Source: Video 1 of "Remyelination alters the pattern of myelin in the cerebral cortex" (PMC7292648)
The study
The authors use repeated two-photon imaging through a cranial window over the somatosensory cortex of living, anaesthetised adult mice to follow oligodendrocytes and their myelin sheaths before, during and after feeding with cuprizone, a copper chelator used to injure oligodendrocytes.

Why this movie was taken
It is the overview example of the imaging approach, with one cortical region revisited over weeks. The mouse is Mobp-EGFP: oligodendrocytes express EGFP (shown in white), which labels their cell bodies, cytoplasmic processes and individual myelin sheaths; axons and other cells are not labelled. Single panel; each image is a maximum intensity projection of a 392 x 392 x 100 µm volume, so depth is collapsed. Sessions run from baseline (before treatment), through 3 weeks of 0.2% cuprizone in the chow, then 5 weeks of recovery on normal diet. Printed labels give the time point (first 'Baseline', last '5 weeks recovery'). There are only about 12 distinct images, each held for many frames. Scale bar 50 µm.

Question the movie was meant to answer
What happens, if anything, to the EGFP-labelled cells and sheaths in this region across treatment and recovery, when, and where?

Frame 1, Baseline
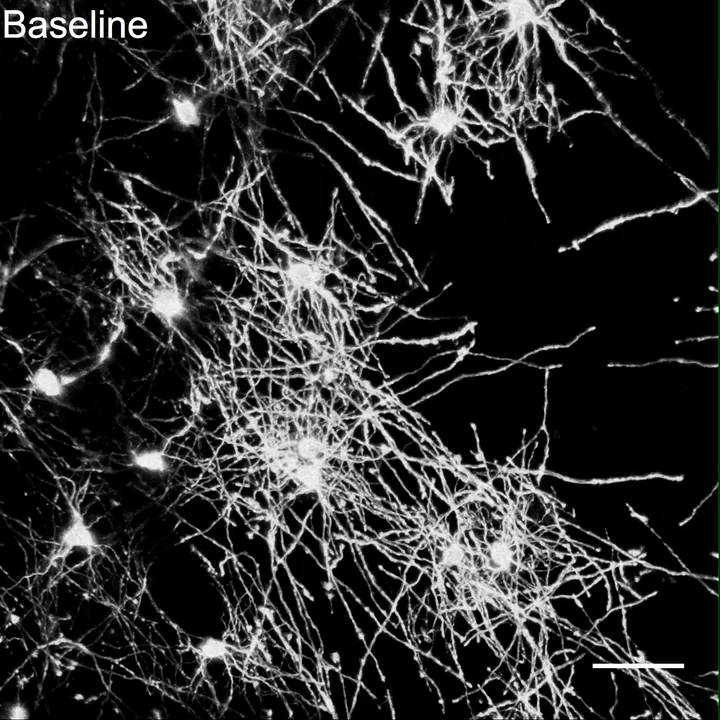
Mature oligodendrocytes in the upper somatosensory cortex are maintaining an established but patchy set of myelin sheaths. About fourteen EGFP-filled cell bodies are visible, and the well-resolved ones send out many thin cytoplasmic processes that each feed sheaths wrapped around separate, unlabelled axons. Their territories overlap into a dense mesh through the centre, while the neighbouring cortex holds only a few isolated sheaths. Those sheaths simply end, as expected where cortical axons are myelinated discontinuously; some ends may be nodes or points where a sheath leaves the imaged volume. Because depth is collapsed, crossing sheaths need not touch.

The sheaths run as long, mostly smooth segments connected to intact arbors, with no widespread fragmentation, so the population looks healthy before treatment. The small swellings along some sheaths are probably cytoplasmic pockets or paranodes rather than damage.

Mobp is switched on late in the lineage, so precursor cells are invisible here, and a new EGFP cell would report that a precursor has differentiated. In other work, cuprizone kills mature oligodendrocytes over weeks while largely sparing precursors. The experiment asks which of these cells and sheaths survive, and whether replacements restore the original pattern or make a new one.

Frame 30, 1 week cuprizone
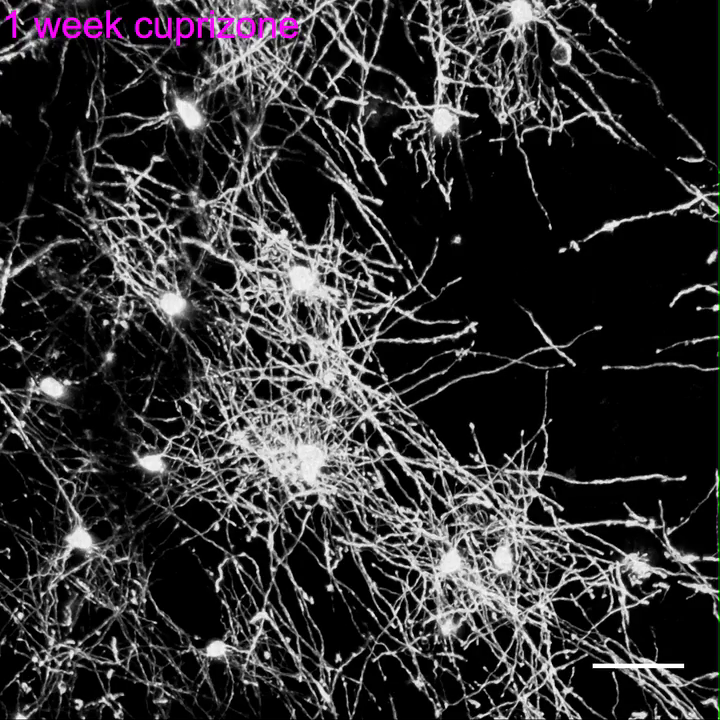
After one week of cuprizone, most mature oligodendrocytes are still alive and still hold their myelin, so the injury has not yet become wholesale cell loss. Nearly all the baseline cell bodies can be found again in place, and several isolated sheaths in the sparse cortex keep almost the same course and ends.

Two cells show change first. One upper oligodendrocyte keeps its soma, but several thick processes and attached sheaths are missing, and those remaining look thinner and more kinked. The left-edge oligodendrocyte has a smaller soma, and its single stout process has broken into a row of beads. Both cells may be failing under metabolic stress, losing processes and myelin before the soma.

Other differences are probably not biology. A ring-like EGFP profile about 11 µm across sits beside the uppermost oligodendrocyte, a spiky body and a star-shaped one have appeared in and below the lower-right mesh, and a few short sheaths cross formerly empty cortex. So many unrelated additions at once suggest that the imaged volume now reaches a slightly different depth, although a newly differentiated or swollen dying cell cannot be excluded for any one of them.

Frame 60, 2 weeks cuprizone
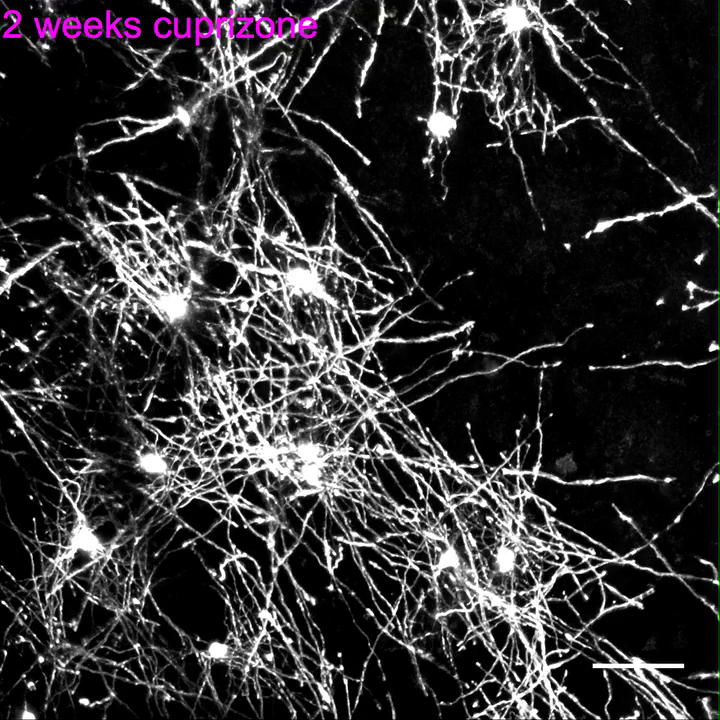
Cuprizone injury is now causing cell loss, but unevenly. One oligodendrocyte at the left edge of the mesh has lost its EGFP-filled soma, and bright debris lies where its beaded process ran, so it has probably died, though death itself was not caught. The upper-left oligodendrocyte's soma has shrunk markedly, although it still bears a few thick processes. The upper cell already losing sheaths at week 1 keeps its soma but has an even sparser arbor. Process or sheath loss ahead of soma loss in these cells fits slow metabolic failure, in which a cell stops supporting its myelin before it dies.

The upper mesh has thinned, but most central and lower somata persist and several isolated sheaths keep their course, so much of the myelin is still supported. Harsher contrast here exaggerates beading and could hide dim sheaths.

The ring-like profile, the spiky body and the star-shaped body have all vanished, together with some short sheaths first seen a week ago, and the sparse cortex looks more like baseline again. That joint disappearance favours a return to the original imaging depth over the death of three cells, and it makes changes in those short sheaths poor evidence for myelin breakdown.

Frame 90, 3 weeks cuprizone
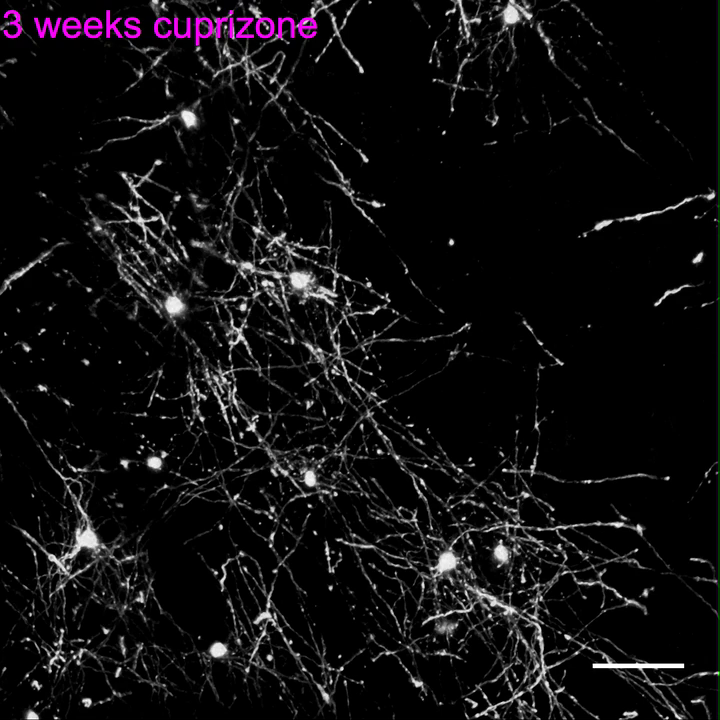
Demyelination is now outpacing cell loss: many oligodendrocytes keep a soma but have lost much of their myelin. The central mesh has thinned to separate, often beaded strands, and scattered EGFP fragments lie among them, as expected from sheath breakdown. Lower overall brightness may hide thin sheaths, but it cannot by itself explain bright beads where continuous segments ran.

The oligodendrocyte below the uppermost cell, already poor in sheaths, has lost its soma and nearby arbor, supporting the idea that sheath loss comes first. One member of the close central pair has probably gone too. The cell left of that pair is now a small, rounded soma ringed by debris, probably dying, and the lower-left cell is similarly rounded with few processes.

Loss remains uneven. The lower-right pair still sits among many sheaths, and one isolated sheath in the sparse cortex is almost unchanged while another below it has vanished. I see no convincing new oligodendrocyte.

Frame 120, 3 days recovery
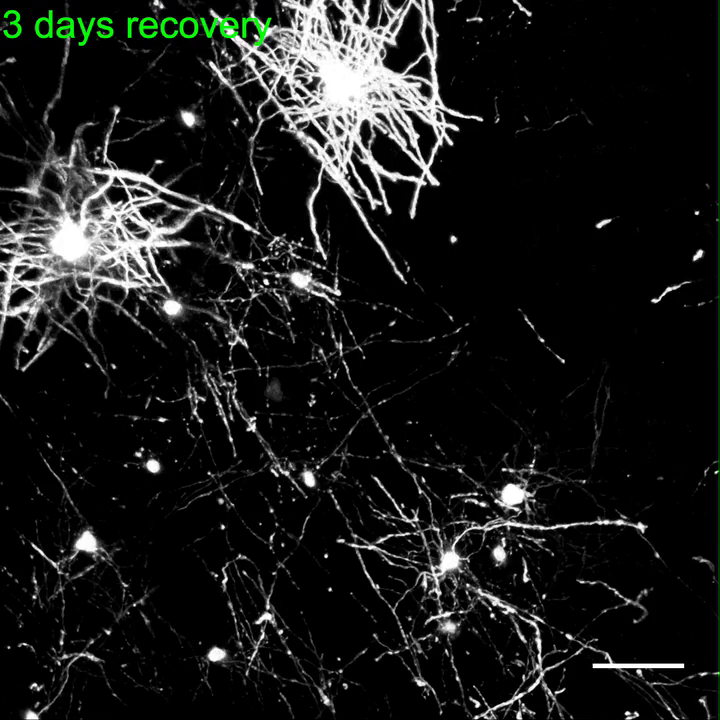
Regeneration has begun while degeneration continues. Within three days of cuprizone ending, precursors have apparently produced two large oligodendrocytes, one at the left edge of the mesh and one near the top, where no soma stood before. Each already carries dozens of smooth, continuous sheaths. Both far outshine the surviving cells, as expected of newly differentiated oligodendrocytes expressing abundant EGFP, though saturation exaggerates their sheath thickness. A third new soma beside the lower-right pair has only short, fine processes, so it is probably at an earlier stage. A faint soma-sized profile in the centre may be another cell switching on Mobp.

Removing the toxin has not rescued the injured cells. The uppermost oligodendrocyte has vanished with its arbor, the long isolated sheath in the sparse cortex has shrunk to a stub, and the central and lower-left arbors have thinned further. Several old somata persist almost bare, consistent with delayed death. Some new sheaths cross formerly sparse territory, so replacement need not copy the old pattern.

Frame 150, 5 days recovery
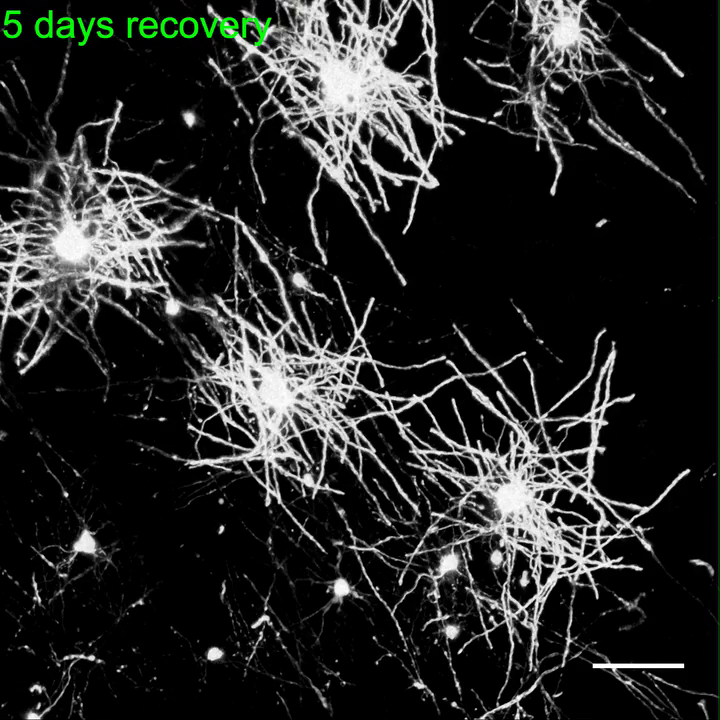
Oligodendrocyte regeneration is now outpacing visible loss, and it moves fast. The faint central profile was indeed a cell switching on Mobp: two days later it is a bright oligodendrocyte with dozens of smooth sheaths. The new soma beside the lower-right pair has turned its short processes into a comparable arbor. A further oligodendrocyte has appeared at the upper right, roughly 25 µm from where the uppermost oligodendrocyte was lost, so it re-enters that cell's territory without taking its exact place. A small soma with fine processes below the central cell is probably just differentiating.

The two earlier new cells keep most of the same sheaths and ends. Each cell therefore seems to lay down most of its sheaths in a burst of a few days, then mostly hold them. In mouse cortex after single-cell ablation, new sheaths likewise reach their final length soon after they start to form [PMC7525521].

Old cells do not recover: the rounded, debris-ringed soma left of the central pair has vanished, and the older lower-right oligodendrocyte has lost much of its arbor. Nearby replacement may bring new myelin to some of the same axons, but unlabelled axons leave that untested.

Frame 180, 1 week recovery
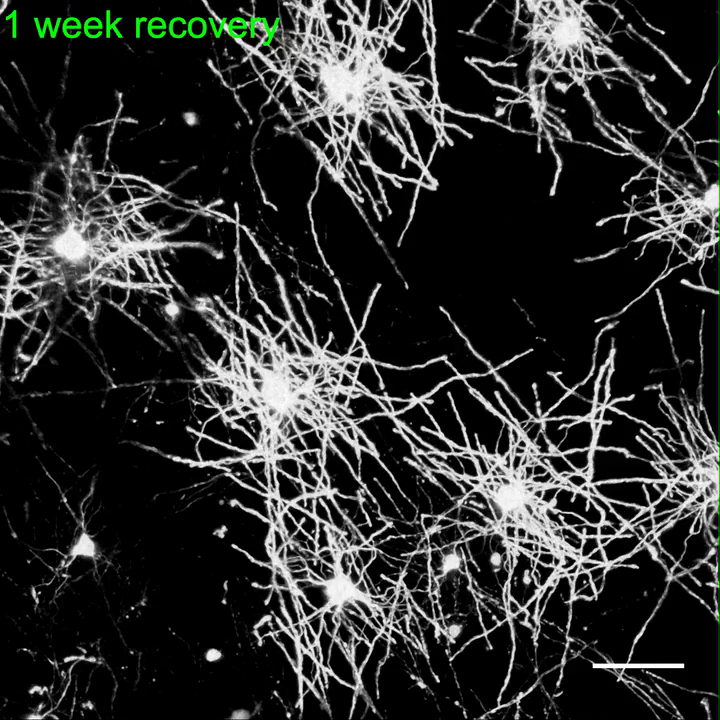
The cortex is still adding oligodendrocytes at a high rate. The small soma below the central cell was indeed differentiating: within two days its few fine processes have become an arbor of dozens of smooth sheaths, filling ground that held only faint remnants. Two more arbors now reach in from the right edge, where almost no EGFP was visible at 5 days, and a dim soma has appeared at the lower border. Precursors there have probably passed from Mobp-negative to EGFP-bearing within about two days.

The earlier new cells keep most of their sheaths but still adjust them. A sheath descending from the top cell has extended into the gap toward the central cell. The one beside it, the longest at 5 days, has dimmed, but its tip stays in place, so this is not evidence of retraction.

Old cells keep fading: the small soma above the central cell is gone, and the last member of the old central pair can no longer be found beneath the new sheaths. Several bare somata and the sparse lower-left cell persist without rebuilding dense arbors. New myelin is also uneven, leaving the lower-left cortex largely unrepaired and extending into the formerly sparse right side.

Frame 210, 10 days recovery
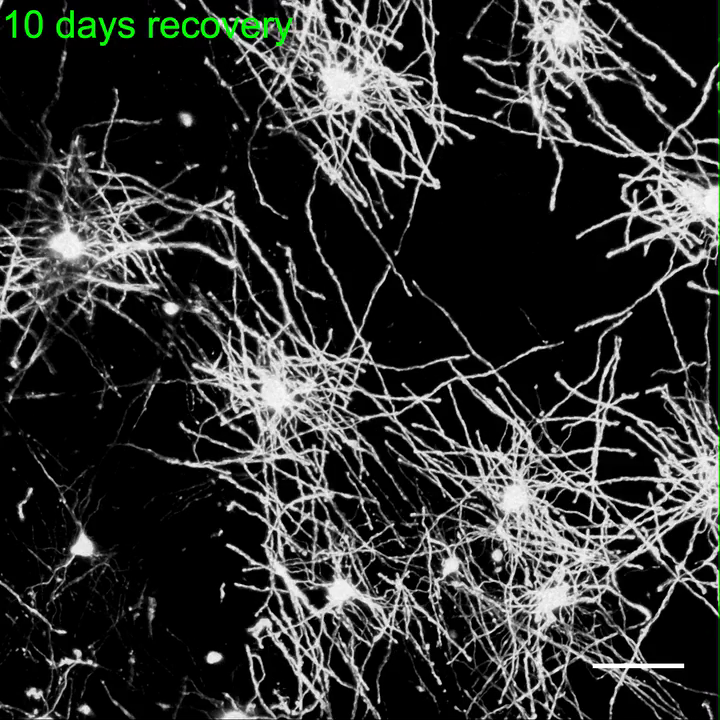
Regeneration continues but is slowing. The clearest addition is an oligodendrocyte just below the lower-right new cell, where no soma stood three days earlier. It already carries dozens of fine sheaths, some filling the nearby gap, so it probably differentiated in the same rapid burst as its predecessors. At the upper right edge, the arbor has become much denser around a second bright, soma-sized mass beside the first cell body, probably another new cell. The soma at the lower border has brightened, and thin processes or sheaths now spread from it into the bare lower-left cortex.

Established new cells are now mainly refining their myelin. Across the empty central cortex, sheaths from the top and central cells have lengthened until their ends nearly meet, as has another pair from the top and lower-right cells. Each pair probably shares an axon and may be closing on a future node, though the projection cannot prove it. The top cell's dimmed sheath is brighter again and still ends in the same place.

The rounded remnant below the lower-right cluster has gone. Other bare somata, including the one below and right of the left cell, and the sparse lower-left cell persist without dense arbors.

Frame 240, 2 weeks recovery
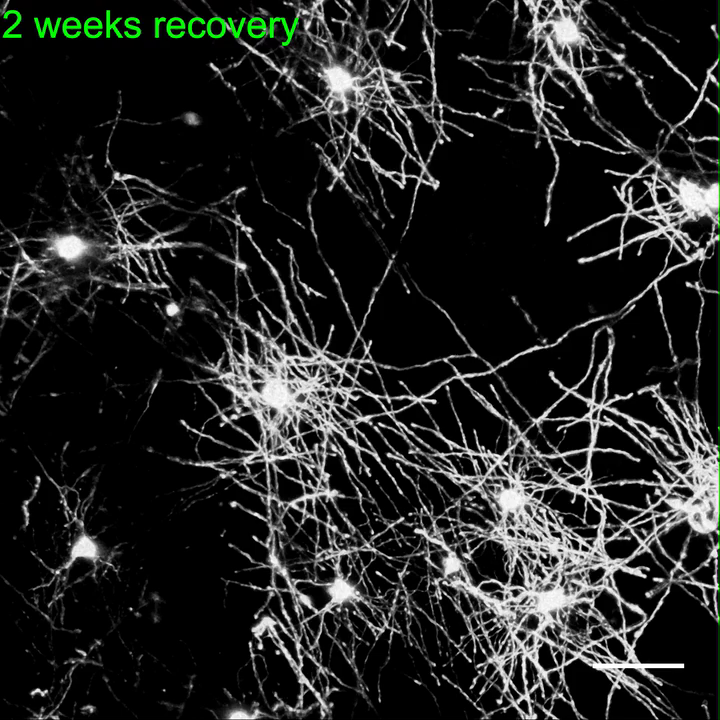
Myelin repair is now mostly a matter of consolidating arbors: the interior of the field gains no new soma over these four days, and any additions are at its right border. There, a cell body about 13 µm wide stands out beside the soma already known, and a ring-like, looped body has appeared in the lower-right edge arbor. The tissue there has shifted by only about 2–3 µm, too little to bring whole somata into view. They are probably recently differentiated cells, though a small depth change remains possible. The regenerated oligodendrocytes in the interior all persist, and most resolvable sheaths keep their course and ends.

Growth continues locally. In the central gap, a sheath reaching in from the lower cells has met one from the right-edge cell, closing a space of roughly 10 µm into a nearly continuous track. They probably share an axon and may now flank a node, which EGFP alone cannot show.

The left cell's arbor looks much thinner, but dimming also affects other arbors, so reduced signal or a depth change is likelier than mass pruning. Meanwhile, two small rounded remnants, beside the lower-right cluster and in the lower-left cortex, have vanished, and the bare soma in the upper left has faded. The sparse lower-left cell has not rebuilt its arbor, leaving that cortex poorly remyelinated.

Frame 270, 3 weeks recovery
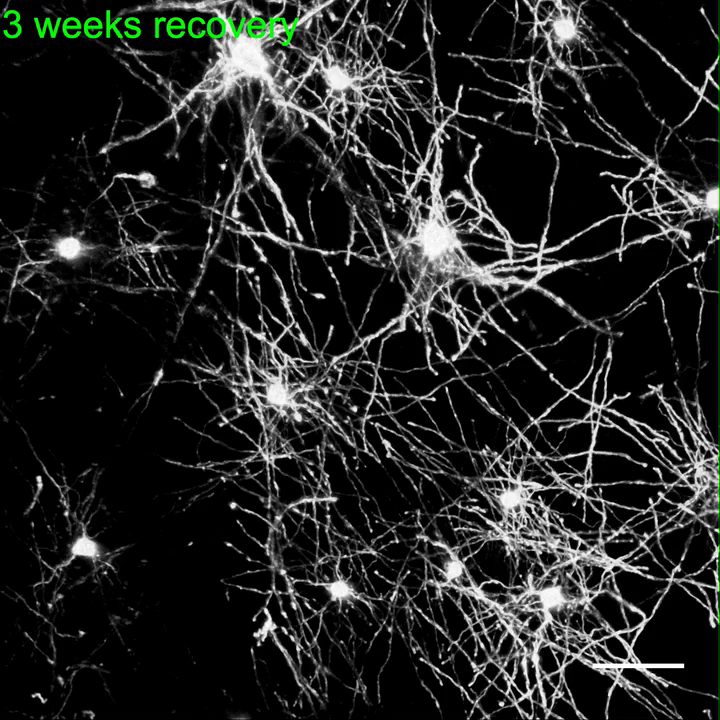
The cortex is again adding oligodendrocytes in its interior. Within a week, one new cell has appeared beside the top cell and another in the empty gap to its lower right, each with an arbor of many thick, smooth sheaths. Precursors there probably differentiated in a late burst, consistent with open territory still recruiting cells.

These two far outshine the earlier regenerated cells, whose somata and sheaths now look smaller and thinner. The surviving lower-left oligodendrocyte looks unchanged over the same week, so display scaling alone is an unlikely cause; EGFP probably peaks early and declines with maturation. Most older sheaths keep their course beneath the new ones, including the long track crossing the central gap, so newcomers add myelin without obviously displacing it.

Delayed loss continues: the bare rounded soma below the left cell and the faded one in the upper left have both vanished. The extra body at the upper right edge and the looped one below it are also gone, although the neighbouring sheaths have moved by less than 1 µm. These may be new oligodendrocytes that failed to survive, or cells lying outside the imaged depth. In middle-aged mouse cortex most differentiating precursors are lost before they myelinate [PMC8335399]. The sparse lower-left cell remains unrepaired.

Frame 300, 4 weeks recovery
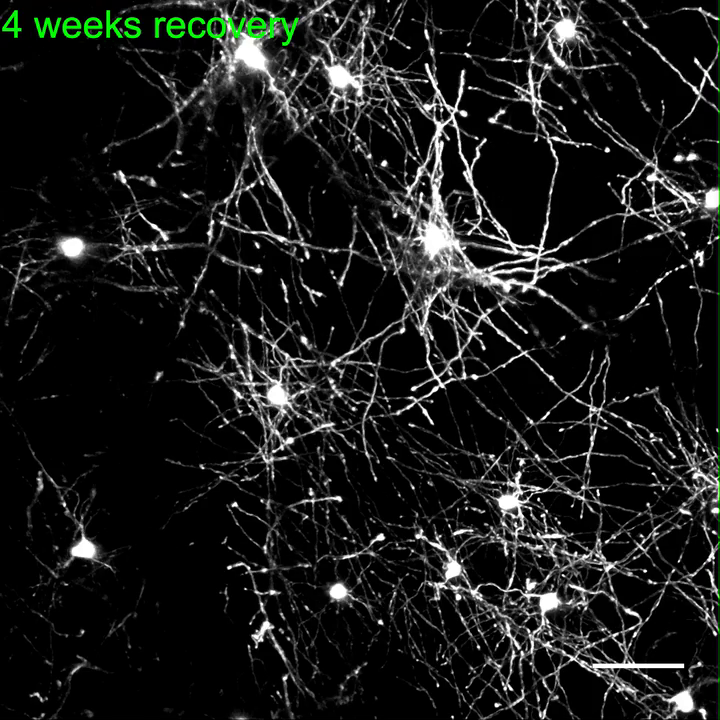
The cortex is still adding oligodendrocytes, but only slowly, while most regenerated myelin is kept. A bright soma now sits in the lower-right corner, where the previous week showed none. Its neighbours have barely moved, so a field shift is unlikely. It has only short processes of its own that I can resolve, so it probably differentiated recently.

The two late arrivals from last week keep their main sheaths, but their somata are smaller and their sheaths thinner. This supports an early peak in EGFP followed by decline as the cells mature. Sheaths across the field look thinner and more beaded too, while their courses and many ends are unchanged, so harsher contrast is likelier than renewed demyelination.

Myelin is still being adjusted in places. In the upper left, a rounded bulb that had formed on a short sheath near the left cell is now replaced by bright fragments, probably local breakdown or remodelling of that sheath rather than the death of an old cell. The sparse lower-left cell survives with an even fainter arbor, and its surroundings remain largely unrepaired four weeks after cuprizone.

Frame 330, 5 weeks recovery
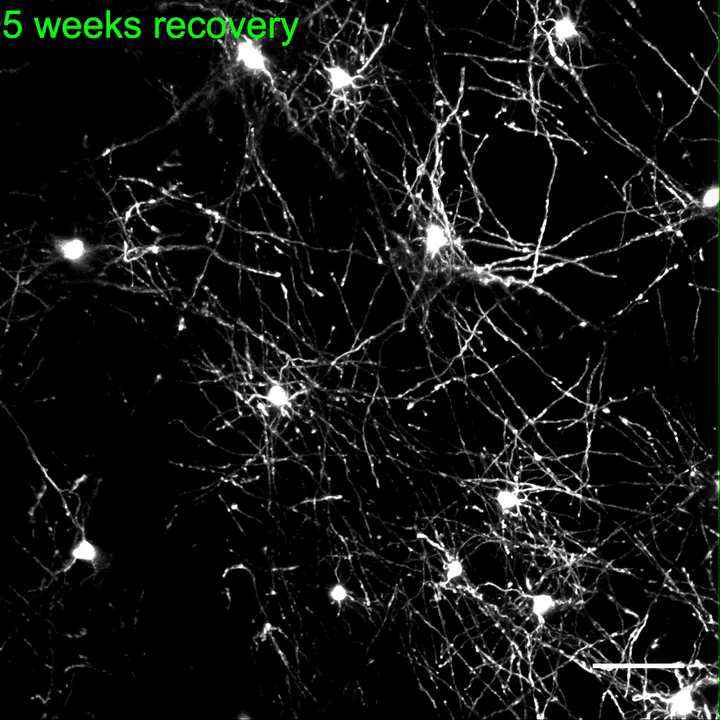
The cortex has settled into a new myelin pattern, with one late oligodendrocyte still completing its arbor. The soma in the lower-right corner now carries many thick, bright sheaths, confirming that last week's cell was newly differentiating. It built this arbor within a week, so precursors can still myelinate quickly five weeks after cuprizone.

No other new soma is convincing, and every resolvable cell body persists. Around the late central cell, most sheaths keep their courses and ends, although its EGFP signal is weaker, as expected if expression declines with maturation. One sheath descending from the top cell has dimmed; dimming elsewhere makes loss uncertain.

Oligodendrocyte number is close to baseline, about thirteen somata against fourteen, but most occupy new positions. Their sheaths fill the formerly sparse right side, while the lower-left cortex stays poorly covered around its sparse, lasting cell. Regeneration has therefore restored cell number better than the original myelin pattern; whether the same axons were rewrapped remains unknown.

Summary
Mature oligodendrocytes each maintain many sheaths on separate axons; when these cells fail, unlabelled precursors must differentiate to replace them. At baseline about fourteen EGFP-filled cells supported a dense central mesh beside sparsely myelinated cortex. Most survived the first week of cuprizone, though two already showed missing or beaded processes. At two weeks somata began to disappear, and by three weeks many remaining cells had thin, beaded or missing sheaths, so in several cells sheath loss preceded soma loss. Loss continued after the toxin stopped, with bare remnants still disappearing up to three weeks of recovery.

Replacement overlapped this delayed loss. New oligodendrocytes stood out by three days of recovery and accumulated fastest through one week, often forming dozens of sheaths within days. Additions slowed by ten days, were confined to the right border at two weeks, and resumed in the interior at three, with another cell at four. By five weeks about thirteen cells were present, mostly in new positions. The bright somata of new cells shrink severalfold as they age, while the lower-left survivor's stays nearly constant through recovery. EGFP therefore probably falls with maturation, and thinner-looking sheaths need not mean lost myelin.

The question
The movie answers clearly that oligodendrocytes and sheaths in this region are lost and then replaced, mostly by new cells. Comparing baseline with three weeks of cuprizone shows demyelination; one week of recovery shows many new arbors amid dying remnants; five weeks shows cell number near baseline but a changed layout. Only two original cells are convincing survivors: the sparse lower-left cell and one of the lower-right pair. Regeneration extends into formerly sparse right-hand cortex and leaves the lower-left poorly covered.

It answers only partly whether myelin is restored. Axons are unlabelled, depth is collapsed and varies slightly between early sessions, brightness varies, and this is one region. In a sham-fed region filmed for the same study, the baseline somata persist for nine weeks while a few new cells are added. That supports cuprizone as the cause of the losses here, but some late additions could be ordinary turnover.

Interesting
1. Some new cells may not last. The regenerated cell below the centre carries dozens of sheaths at one week of recovery, but by five weeks its soma is small and rounded, about half the area of most of its siblings', with few nearby sheaths. Two extra cell bodies at the right border at two weeks are gone at three, although the tissue there barely moved. Confidence is moderate to low because EGFP also dims and depth may vary. Three-dimensional sheath tracing with label-free reflectance imaging of myelin would test it.

2. The lower-left survivor outlasts cuprizone but never visibly rebuilds its arbor, and little new myelin forms around it. Survivors may have limited capacity to regrow, or local precursors may be scarce or blocked. I am confident of the pattern, not the cause. Imaging labelled precursors alongside Mobp-EGFP, and ablating single survivors, would separate these.

3. Between one and two weeks of recovery, sheaths from different cells grow until their ends nearly meet in the central gap. They may share an axon and form a node there. Confidence is moderate; axon labelling with Caspr and sodium-channel staining would test it.

